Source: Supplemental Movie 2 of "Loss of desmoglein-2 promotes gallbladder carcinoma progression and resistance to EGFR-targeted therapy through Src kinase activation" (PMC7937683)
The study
The authors use two human gallbladder carcinoma cell lines, SNU308 and JCRB1033, carrying either a control shRNA (shCtrl) or an shRNA that knocks down the desmosomal cadherin desmoglein-2 (shDsg2), and test what desmoglein-2 does in cell growth, movement and signalling.

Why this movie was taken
It is one of four movies (1-4) cited with the cell migration assay. Cells were grown for 24 h on either side of a culture insert; the insert was removed, leaving a cell-free gap, and the cells were filmed in fresh medium at 37 °C with a 20x objective. Single panel, greyscale transmitted light; no fluorescent marker is described, and no label, clock or scale bar is seen in the supplied frames. The caption names neither cell line nor shRNA; from the file order it is probably an shDsg2 movie, possibly SNU308, but this is unsure. Filming lasted 12 h; the paper gives the interval as both 15 min and 5 min, and neither fits the 73 frames (about 10 min apart if they span 12 h).

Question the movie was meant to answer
How do the cells at the edge of the gap move over 12 h, for comparison between control and desmoglein-2 knockdown cells?

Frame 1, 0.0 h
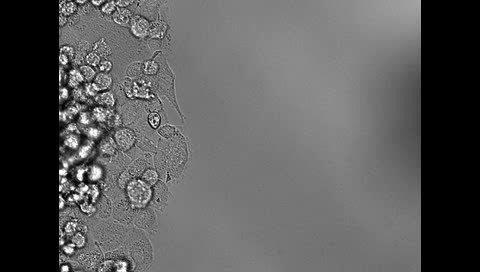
This is a sheet of human gallbladder carcinoma cells that has just gained a free edge. Such epithelial cells are normally held together by adherens junctions, tied to actin, and by desmosomes, in which cadherins such as desmoglein-2 couple neighbours to the keratin network. In other epithelia, cells freed on one side push out actin-driven lamellipodia, grip the substrate through integrins and pull on followers through these junctions. The experiment asks how losing desmoglein-2 changes that advance; this movie is probably a knockdown, but neither the protein nor the junctions can be seen here.

At the start, the front cells are already flat and spread, and the gap beyond them is empty, with its opposite margin out of view. Their edges differ: one cell bulges forward in a broad, thin, convex lamella, while the cell above it has a smooth, inward-curving margin drawn out to a point, probably tension-bearing cortex strung between adhesions. Neighbours still meet along visible borders, so the margin is largely a connected sheet. Behind it, many rounded, refractile cells are heaped up; they could be loosely attached, dividing or dying, and one still frame cannot separate these. No direction or speed can be judged yet.

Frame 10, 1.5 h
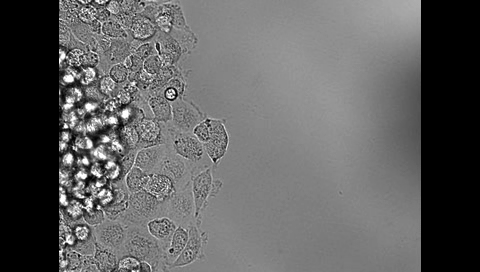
The cells are now migrating into the gap, and they mostly go as a connected sheet. The lower front is quickest, gaining between one and a half and two cell widths, while the upper front gains about one. Neighbours still meet along visible borders. The rows behind have moved up too, so this is more than front cells stretching; whether followers are pulled through junctions or crawl by themselves cannot be seen.

The bulging cell keeps its lead but has lost its broad lamella, becoming compact and dark-rimmed, probably because its cortex contracted and it thickened. Below it, a cell has moved up to the margin and now extends a small ruffled protrusion, as do others along the edge, consistent with local actin assembly.

Behind the front, cells fill the clear patch near the upper margin, and one large rounded cell lowers and spreads among its neighbours. The heap's front moves up by about a cell width. Its persistence makes mitosis an unlikely explanation for most of its round cells; loosely attached or piled-up cells fit better, though dying ones remain possible.

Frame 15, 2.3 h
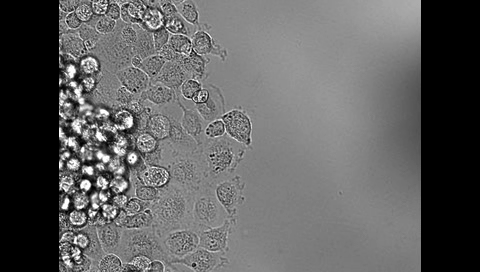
The sheet speeds up in its upper part, so both halves of the edge now gain roughly another cell width, and the lead is shared. The upper front moves about twice as fast as in the first 1.5 h and matches the lower one. The compact front cell still moves forward, with a smaller rounded cell now distinct from it but trailing in contact. Just below them, a cell from the second row has reached the margin and spread a thin, ruffled lamella, filling the recess there. The spindle-shaped cell farther down has shortened and broadened, with ruffles facing the gap. Several cells thus probably build their own actin-driven protrusions rather than being towed by one leader.

Between front and heap, many cells are broad and very thin, with faint borders. No clear division is visible, so spreading and forward movement probably account for most of the new cover. The small refractile cell travels with the sheet near its margin, perhaps riding on it. The heap barely advances, and a large granular cell beside it lags and becomes compact and sharp-rimmed, suggesting weaker substrate grip.

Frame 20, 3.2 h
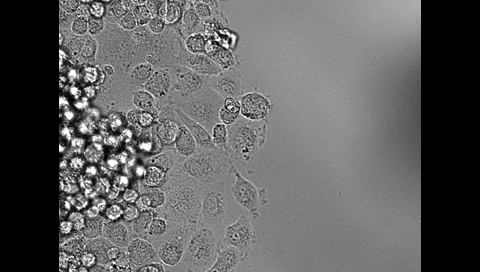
The sheet gains about another cell width, and its foremost cell keeps advancing with little visible lamella. That cell loses its pointed rear and becomes almost spherical, briefly regains an angular outline, then rounds again with short spikes. High cortical contractility with weak spreading would fit. Early mitosis is possible, but no division follows here. The cell also parts from its small trailing companion, and the rounded cell carrying the refractile one moves up against it, so contacts at the front are exchanged rather than fixed. The cells below it crawl on ruffled, thin edges.

Behind them, a broad flat cell is drawn into concave sides between its neighbours, suggesting tension within the sheet. Behind the upper margin, round cells now border a smooth clear patch; faint granules within it suggest a very flat cell rather than bare substrate.

Beside the heap, one cell abruptly blebs around 2.7 h and by 3.2 h leaves a rounded, refractile body against an intact neighbour. Apoptosis or blebbing around a division could explain this. Another near the upper margin has just turned crumpled and refractile; death is likely but not settled. The lagging granular cell rounds further as the heap's edge reaches it.

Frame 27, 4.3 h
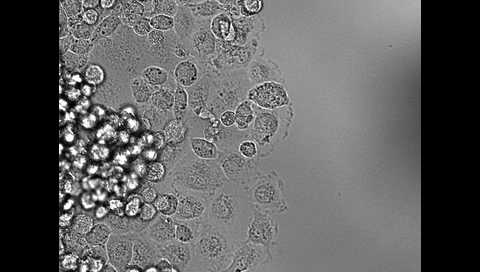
The sheet keeps closing the gap by about another cell width, with more of the edge crawling on thin lamellae, and one cell behind the lead group probably divides. That pale, smooth, round cell gives way by 4.2 h to two smaller rounded bodies in contact, which by 4.3 h become a beaded string with a larger mass toward each end. Blebbing during cytokinesis fits best; apoptotic fragmentation is still possible.

The compact lead cell turns angular by about 3.5 h, then elongates into an oval with tapered ends. Its change of shape without division makes early mitosis unlikely and favours shifting cortical tension and adhesion. The cell below spreads a broad, ruffled lamella that now reaches slightly ahead of it, while the cell above fans out too. Farther down, the former spindle cell becomes broad and ruffled, probably through local actin assembly.

An elongated cell appears to leave the heap's border and move forward, while the round granular cell beside it stays put. The refractile body left by blebbing beside the heap gives way to an ordinary granular cell by about 3.7 h, so that blebbing was probably not fatal. Near the upper margin, the crumpled material becomes a compact refractile body that overlaps a round cell by 4.3 h.

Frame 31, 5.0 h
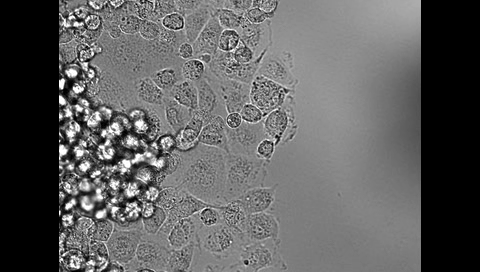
The sheet's advance slows and becomes uneven, probably because protrusion is now balanced by contraction: the upper front gains less than half a cell width and the lower front almost nothing. The lead cell spreads from an oval into a polygon with corners drawn toward its neighbours, which favours renewed adhesion and tension at contacts. The cell above it fans out slightly ahead, while the formerly broad, ruffled cell lower down narrows and its front pulls back. The lowest front cell pushes forward, and near the upper margin a ruffled edge becomes smoother and taut.

The beaded cluster flattens by 4.7 h into faint, granular material, and by 4.8 h two small, pale cells of similar size lie there. This supports a blebbing division, with both daughters spreading within about half an hour.

Behind the front, a cell beside the heap stretches from about 4.7 h into a thin process reaching a cell nearer the gap. This suggests pulling across rows, though its junctions are not visible. At the heap's upper edge, a round cell turns lumpy, probably blebbing. The lagging granular cell is now partly overlapped by the heap, whose border pushes a few round cells forward.

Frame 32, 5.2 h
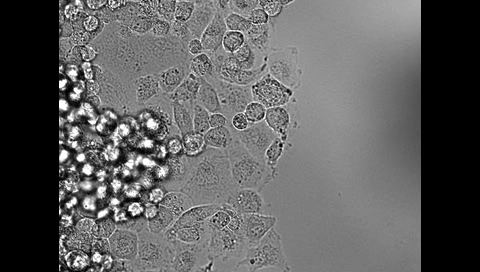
The front is now remodelling its edge more than advancing, with protrusion and retraction running side by side. The cell just below the lead cell withdraws most of its broad ruffled lamella, leaving a scalloped fringe and dark beads around its compact body, probably because its outer adhesions released as its cortex contracted. The small cell beneath it stretches along the margin, with a beaded tail that may be retraction fibres or blebs. Above, the fan-shaped cell keeps spreading a thin lamella, and the lead cell is drawn into a diamond with sharp corners, in keeping with tension at its contacts. Lower down, one margin cell pulls back while the lowest front cell spreads forward, so the edge is not driven in unison.

Behind it, the long thin process is replaced by a broader, shorter cell lying farther forward, as if its rear had been pulled in. Beside the heap, a cell becomes round and sharp-rimmed; weaker adhesion or mitotic entry are both possible.

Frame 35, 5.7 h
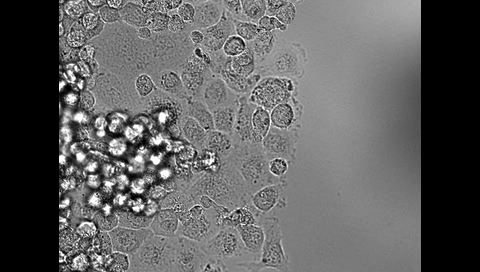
The front advances again, by about a third of a cell width, and mainly by exchanging which cells hold the margin. The small cell with the beaded tail retracts into a sphere by 5.3 h and stays round, while the flat cell behind it slides past and extends a ruffled lamella into the recess. Above, the scalloped cell rounds, and a new thin fringe appears at its edge, so the retraction there was temporary. The lead cell loses its diamond corners by 5.5 h, then broadens with a lumpy margin, probably as cortical tension eases. One of the small round cells behind the front spreads without dividing, consistent with regained adhesion.

Lower down, a round cell becomes crumpled and trails a thin, bulb-ended process, perhaps a rear still stuck to its neighbours.

Beside the heap, the smooth, sharp-rimmed cell gives way by 5.7 h to two lumpy, refractile masses. Blebbing death, blebbing during a division, or cells shed from the heap could all look like this. Nearer the upper margin, a dark, rod-like body appears at the end of a granular cell; a contracted tail fits at least as well as a dying fragment.

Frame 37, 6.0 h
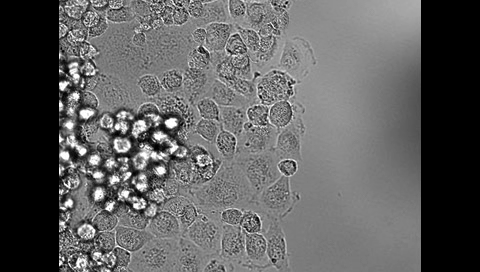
The front gains up to a quarter of a cell width, and local cell shape again decides where. The fan-shaped cell above the lead cell pushes out a broad, arc-shaped lamella with a ruffled rim, probably by branched actin assembly, and now leads. The former leader stays compact and lumpy, moving forward only slightly. Lower down, an oval margin cell flattens into a broad polygon, consistent with renewed adhesion. The small sphere above it is carried along with its neighbours without spreading.

Several cells in the rows behind contract into sharper-rimmed, rounder bodies, so spreading and compaction still coexist within the sheet.

The crumpled cell's bulb-ended process shortens into an oval body touching a round cell by 6.0 h. My stuck-rear reading is therefore less secure: these may be two tethered cells, or possibly unequal products of a division.

Beside the heap, the refractile masses now lie on or within a spread, pointed cell. Debris riding on it, engulfment, recovery from blebbing, or daughters settling after a division are all possible, so death there is not shown.

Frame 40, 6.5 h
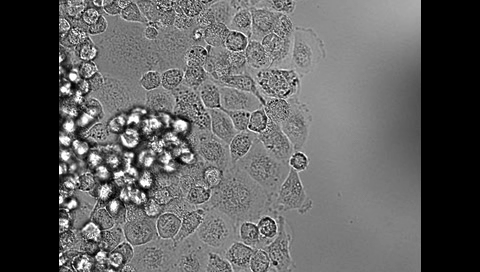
The front gains roughly a quarter to a third of a cell width, again by swapping which cells hold it. The fan-shaped cell keeps its broad lamella and stays ahead. Below the lumpy former leader, a margin cell spreads upward past the round cell, which barely moves and ends up behind it. The thin fringe seen beside that round cell at 5.7 h may therefore have belonged to this neighbour.

Second-row cells become more angular, and one draws out a thin process between front cells, in keeping with tension or squeezing forward. The tethered pair moves on together; one partner briefly trails a thin tail, then rounds, consistent with rear release.

At the heap, a half-hidden round cell emerges and flattens, so at least some cells there can still adhere. The refractile complex resolves into two rounded cells, making death there less likely; a blebbing division is possible, but the heap hid its start. Near the upper margin, a small cell shrinks into a bright body, probably apoptosis.

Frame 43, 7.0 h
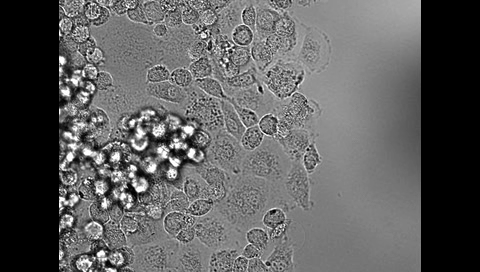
The sheet gains a cell near its lower margin while the front advances unevenly, by about a third of a cell width above and about half that below. A flattened follower rounds into a smooth sphere by 6.7 h, and at 7.0 h two smaller spheres, each about two-thirds as wide, lie in contact in its place. This is most likely a division, without the violent blebbing seen at 4.3 h.

The small sphere carried at the margin since 5.3 h becomes pointed by 6.8 h and keeps up with the front, consistent with renewed adhesion. The fan-shaped cell maintains its arc-shaped lamella. Below it, a lumpy cell body now lies forward over a thin fringe, either a second-row cell moving up or the margin cell contracting. Both cells of the tethered pair persist, but a small wrinkled body appears against the dark-rimmed one, beside a very thin, convex outline, cause unclear.

The process between front cells pulls back, leaving a dark, bulbous tip by 7.0 h. It therefore did not carry that cell forward, and its hold ahead was probably lost.

Near the upper margin, refractile beads appear abruptly between 6.8 and 7.0 h; apoptotic blebbing or another blebbing division are possible. Lumpy material below the heap peaks at 6.7-6.8 h and then subsides, so death there is uncertain.

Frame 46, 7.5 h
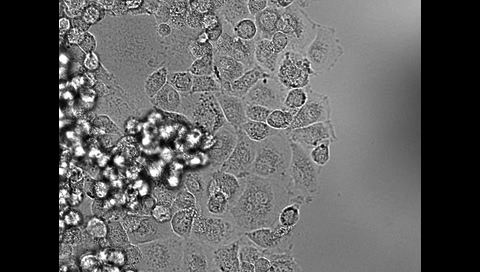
The upper front advances by almost half a cell width while the lower front gains far less, so the two parts begin to separate. Many cells shift from rounded to broad, angular shapes, consistent with stronger adhesion and tension along shared borders. The fan-shaped leader's smooth arc becomes angular and scalloped as it moves ahead, suggesting local retraction between anchored points. Below it, the lumpy mass separates by 7.5 h into a small round cell and a flat, ruffled polygon at the edge, so it was probably two overlapping cells. The pointed small cell rounds again yet keeps up.

Lower down, the new daughters start to flatten by 7.5 h. In the tethered group, the follower stretches from about 7.3 h into a spindle that reaches the wrinkled body behind the round partner, perhaps pulling through that contact.

Beside the clear patch, rounded cells meet along straighter borders, and flat cells emerge from the heap's edge, so more of its cells can still spread.

The refractile beads near the upper margin vanish by 7.3 h, leaving flat cells there. Transient blebbing with recovery, or around a division, is therefore more likely than death, though clearance of a dead cell is possible.

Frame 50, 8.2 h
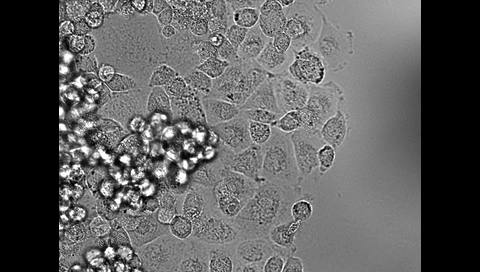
The upper front advances by about two-thirds of a cell width, while the margin below gains less than a fifth and its cells shift between spreading and contraction. The fan-shaped leader and the broad cell below it carry wide, ruffled lamellae forward. The flat, ruffled polygon rounds from about 7.8 h into an oval body with a thin fringe, yet keeps pace, so compaction again does not stop movement. The broad cell farther down gains almost nothing.

The spindle-shaped follower shortens into a compact body farther forward, still touching the wrinkled material behind the round partner. This supports pulling through that contact, though its own crawling could do the same. In the second row, a round cell becomes pointed at both ends by 8.0 h, as if under tension.

Beside the heap, one cell flattens at 7.7 h, then narrows into a dome by 8.0 h, so spreading there is reversible. Another extends into the clear patch's edge.

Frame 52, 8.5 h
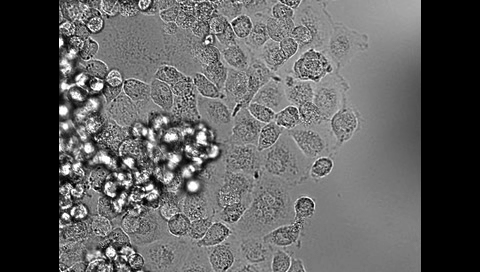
The upper front keeps advancing while the lower front nearly stalls. The fan-shaped leader draws its lamella into a ruffled point about half a cell width farther into the gap, probably through more focused protrusion. The broad cell and the thin-fringed oval body below it follow. The small cell beneath loses its tail and contact with that body, then rounds without gaining ground, so detaching from neighbours does not itself speed movement. The follower tethered to the wrinkled material, which had compacted, stretches toward it again while the round partner barely moves, so any pull there is intermittent.

In the second row, a broad mass resolves by 8.5 h into two cells, one a spindle with a thin, dark rear tip, probably still anchored behind as its body is pulled forward.

At the clear patch, the cell from the heap side extends a point by 8.3 h, meets the cell opposite and broadens, bridging the patch's lower edge. A bright round cell separates from the heap's front without spreading, suggesting weak attachment.

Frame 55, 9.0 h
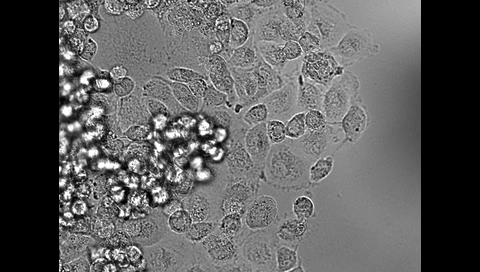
The upper front gains about another third of a cell width, while the lower front stays stalled. The fan-shaped leader and the broad cell below it advance behind thin, ruffled lamellae. The oval body keeps pace, with thin processes still running back toward its followers. Followers compact instead: several second-row cells round into a bead-like row still in contact.

Lower down, a very broad, flat cell contracts between 8.8 and 9.0 h into a smooth, sharp-rimmed oval. Rapid loss of spreading, or early mitotic rounding, could explain this. The follower of the stationary round partner rounds by 8.7 h, then becomes irregular again, lying against the wrinkled material.

The spindle's dark rear tip shrinks to a bulb almost in place, consistent with a retracting tail whose end still holds.

At the clear patch, the bridge at the lower edge proves temporary: its cell loses contact on the heap side by 8.7 h and draws up against its forward neighbour, probably because that hold was stronger.

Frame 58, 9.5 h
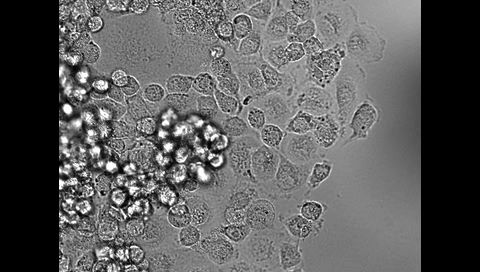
The upper front keeps crawling forward by almost half a cell width, and part of the lower front moves again. The oval body broadens by 9.3 h, then elongates with a trailing tail; its thin link to the follower is no longer visible, consistent with rear release. The bead-like row behind splits: its front two cells spread and move up while the rear two stay round and a space opens, so pull is not passed evenly along it.

Lower down, the stationary round partner advances, and a ruffled fringe appears beside it where the wrinkled material lay. That material was therefore probably part of a living cell. The small tailless cell above becomes angular but gains nothing. The smooth oval cell becomes an almost circular sphere and stays so, larger than its rounded neighbours; after such rapid rounding, mitosis is a strong possibility, but no division is seen yet.

Along the clear patch's lower edge, elongated cells contract into a rounded chain. One draws forward, and a cell emerging from under the heap moves into the vacated place, then rounds. The patch keeps its smooth outline and faint granular centre, as a very flat cell would.

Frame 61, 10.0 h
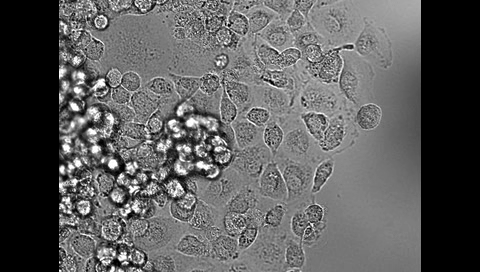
The upper front still advances, but by less than a fifth of a cell width, as one of its foremost cells stops crawling, and a cell lower down probably divides. The fan-shaped leader and the broad cell below it carry thin lamellae slightly forward. The oval body moves ahead on a stretched tail until 9.7 h, then becomes a smooth, pale sphere by 9.8 h and stays nearly in place. Mitotic entry or loss of adhesion could explain this; no division of it is seen yet. Two followers close in behind it, with a wide, ruffled lamella reaching around its rear.

Lower down, the large sphere gives way at 9.7 h to two angular bodies joined at a narrow point, then at 9.8 h to dark, blebbing and refractile pieces. By 10.0 h a compact granular cell and a faint, flattened one lie there. Division with strong blebbing fits best, though the second product merges with its neighbours; death of part of the material is not excluded.

Behind the leader, the lumpy cell compacts while a thick, dark process lengthens toward the leader's rear, either an active extension or a stretched attachment. In the lagging bead-like row, the rear cells become angular, consistent with restored tension. The spindle's dark tail bulb is gone by 9.8 h, probably released. At the clear patch, chained round cells re-spread into pointed shapes.

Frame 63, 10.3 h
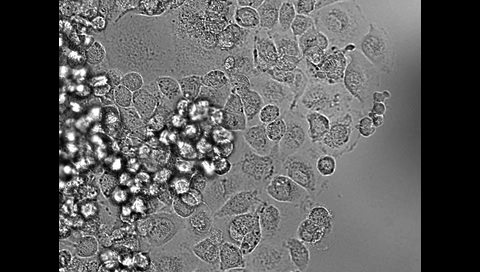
The upper front still crawls forward by a fraction of a cell width, while one of its foremost cells breaks up in shape. The smooth, pale sphere is unchanged at 10.2 h, then by 10.3 h becomes a string of unequal rounded lobes reaching into the gap. A violently blebbing division fits best: the cell had rounded smoothly beforehand, some lobes are larger than the rest, and a similar string behind the front at 4.3 h resolved into two spread cells. Apoptotic fragmentation remains possible at this moment.

Behind the leader, the dark process thins and shortens to a bulb that stays nearly in place as the leader moves on. This favours a stretched attachment giving way. The lumpy cell it came from rounds up, beaded at its rim.

Lower down, the small angular cell draws in its tail and becomes a sphere, while the tethered group below compacts and moves slightly forward behind a thin lamella. In the second row, the two rounded cells behind the lumpy cell flatten, whereas two pointed cells nearer the heap round up yet move forward, so spreading and compaction remain uncoordinated.

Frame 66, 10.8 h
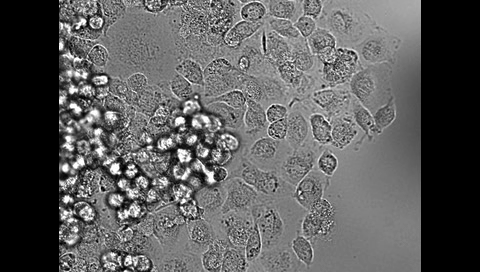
The sheet has gained two cells in place of one at its front, because the lobed body was a dividing cell. Its lobes draw together by 10.5 h, two spreading cells lie side by side by 10.7 h, and by 10.8 h they are pointed, flattened and separate, with thin processes probably gripping the substrate. The sphere from 9.8 h was therefore most likely mitotic, and the lobes were cortical blebs during cytokinesis. Small blebs at the poles are usual in dividing cells (PMC8065111); these are far larger, so the cortex was probably weak or under high tension. Division thus adds cells at the margin alongside migration, and one daughter is already among the foremost cells.

Above them, the broad cell spreads a wide lamella into the gap while the fan-shaped leader gains little. The lumpy cell's dark bulb lasts until 10.7 h and then disappears, probably through release and retraction.

Lower down, the small sphere becomes pointed again, and the oval cell behind it advances to touch the tethered group, which now has a densely bubbled edge, either ruffling or blebbing. At the clear patch, several rounded cells flatten around its edge, but its outline is kept.

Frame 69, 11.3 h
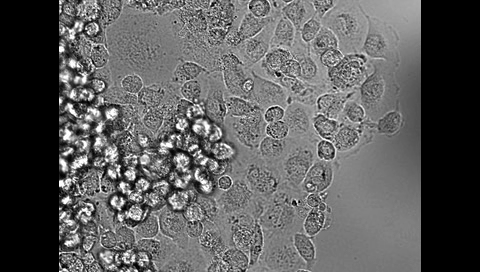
The upper front still crawls forward by a fraction of a cell width, but the new daughters do not speed it up. The leading daughter moves slightly ahead yet rounds up by 11.3 h with a thin rim, while its sister loses its points and falls back among the followers. Their recent spreading was therefore reversible, probably through renewed cortical contraction. Above them, the fan-shaped leader and broad cell keep wide, thin lamellae.

Lower down, the small pointed cell rounds again and is drawn toward the cells above, suggesting a pull along the margin. In the tethered group, the bubbled edge persists to 11.0 h, shrinks by 11.2 h, then abruptly gives way to a compact, sharp-rimmed cell beside small round bodies and a residual fringe. Partial fragmentation or strong blebbing during retraction could explain this; death is unproven.

In the upper sheet, a dark sliver is drawn against a cell that rounds up, consistent with a retracting tail. A small round cell now stands clear of the heap without spreading, suggesting weak adhesion. The heap itself rearranges but gains no ground.

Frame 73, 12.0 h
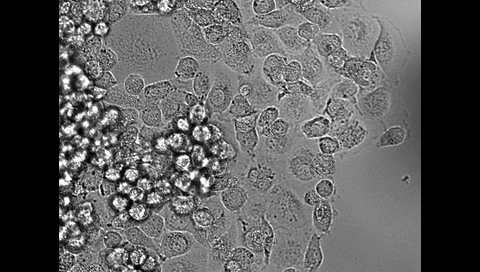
By the end of filming, the front is still crawling, at about a quarter of its pace in the first 4 h, and one of its cells is loosening from the sheet. From about 11.5 h, the leading daughter narrows and draws out a trailing process, then shifts along the edge more than into the gap. By 12.0 h it stands largely apart, perhaps after rear contacts gave way. The fan-shaped leader narrows its body behind a broad lamella, while the broad cell extends a thin fringe slightly farther.

Lower down, the sharp-rimmed cell in the tethered group stretches along the margin by 11.7 h, with a smooth round cell distinct above it by 11.8 h. Strong blebbing or retraction now fits better than fragmentation. The oval cell flattens against its neighbour, again without dividing.

Between the clear patch and heap, a cell rounds up by 11.7 h, then becomes very thin by 11.8 h, so adhesion there remains changeable. The gap stays open, and the patch keeps its granular centre and smooth outline. Nothing in this movie by itself can assign the behaviour to desmoglein-2.

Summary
These gallbladder carcinoma cells invade the gap as a loose but largely connected sheet. Front cells crawl on thin, ruffled lamellae, probably built by actin assembly, while contraction repeatedly pulls cells back into compact bodies. Neighbours stay mostly in contact, so tension probably passes between them, though unevenly.

The lower edge moved first and the upper edge caught up; both advanced quickly until about 4.3 h, with the rows behind moving up too. The advance then slowed sharply, and the lower edge stalled at 4.3-5.0 h. From about 7 h the edge advanced unequally: the upper front kept crawling behind a fan-shaped leader, while the lower front nearly stalled. Leadership changed hands, and compact cells often kept pace.

Cells also divided. One near the lower margin became two between 6.8 and 7.0 h. A margin cell rounded at 9.8 h, blebbed at 10.3 h and formed two daughters by 10.7-10.8 h; one stood largely apart at 12.0 h. Two more probable divisions, at 4.2-4.8 h and 9.5-10.0 h, also blebbed strongly and resembled death at first. Some other cells may have died. The gap's far margin never came into view.

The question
Partly answered. This edge moves collectively, with changing leaders, reversible spreading and late loosening of one cell. Between 0.0 and 5.0 h, the upper and lower fronts gain equal ground. From 5.0 to 12.0 h, the upper front gains about as much again, more slowly, and the lower front about half that.

Movie 1 shows similar cells under the same view and is the likely control. Its edge advanced about half as far in 73 frames, and the sheet's share of the field rose by 27 points there against 55 here. The second pair differs the same way: Movie 4 advanced about 2.4 times as far as Movie 3. If the even-numbered movies are the knockdowns, losing desmoglein-2 goes with faster advance. The labels are inferred, there is one field per movie, and this one starts with a larger heap, so cause is not shown. In keratinocytes, desmoglein-2 knockdown lowered EGFR and c-Src activation (PMC5122330), so faster movement would not follow simply from that pathway. Without a scale bar or settled interval, absolute speed cannot be given.

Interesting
1. Several cells blebbed violently while dividing (clearest at 9.8-10.8 h), yet one divided without it (6.8-7.0 h), as did a cell in Movie 1 at 7.0-7.2 h. Weak mitotic adhesion, a weak cortex or excess tension could explain this. One blebbing division is fairly certain and two are probable; the cause is a guess. Test: image histone and myosin reporters, and count blebbing divisions in control and knockdown.

2. The "clear patch" is probably not bare. From about 4 h its granular centre barely moves, its texture is about ten times that of the empty gap, and its outline is smooth, so it may be one giant, very flat cell, perhaps polyploid or senescent. Movie 1 also holds a large, granular, flat cell late on. Confidence is moderate. Test: stain membrane, DNA and senescence-associated β-galactosidase.

3. The heap moved forward from the start until about 10 h, roughly half as far as the sheet's edge. The sheet may carry it, or crowding may push cells out of it and feed the sheet. The shift is clear; the mechanism is unknown. Test: label heap cells by photoconversion, or wash them off first, and measure the advance.

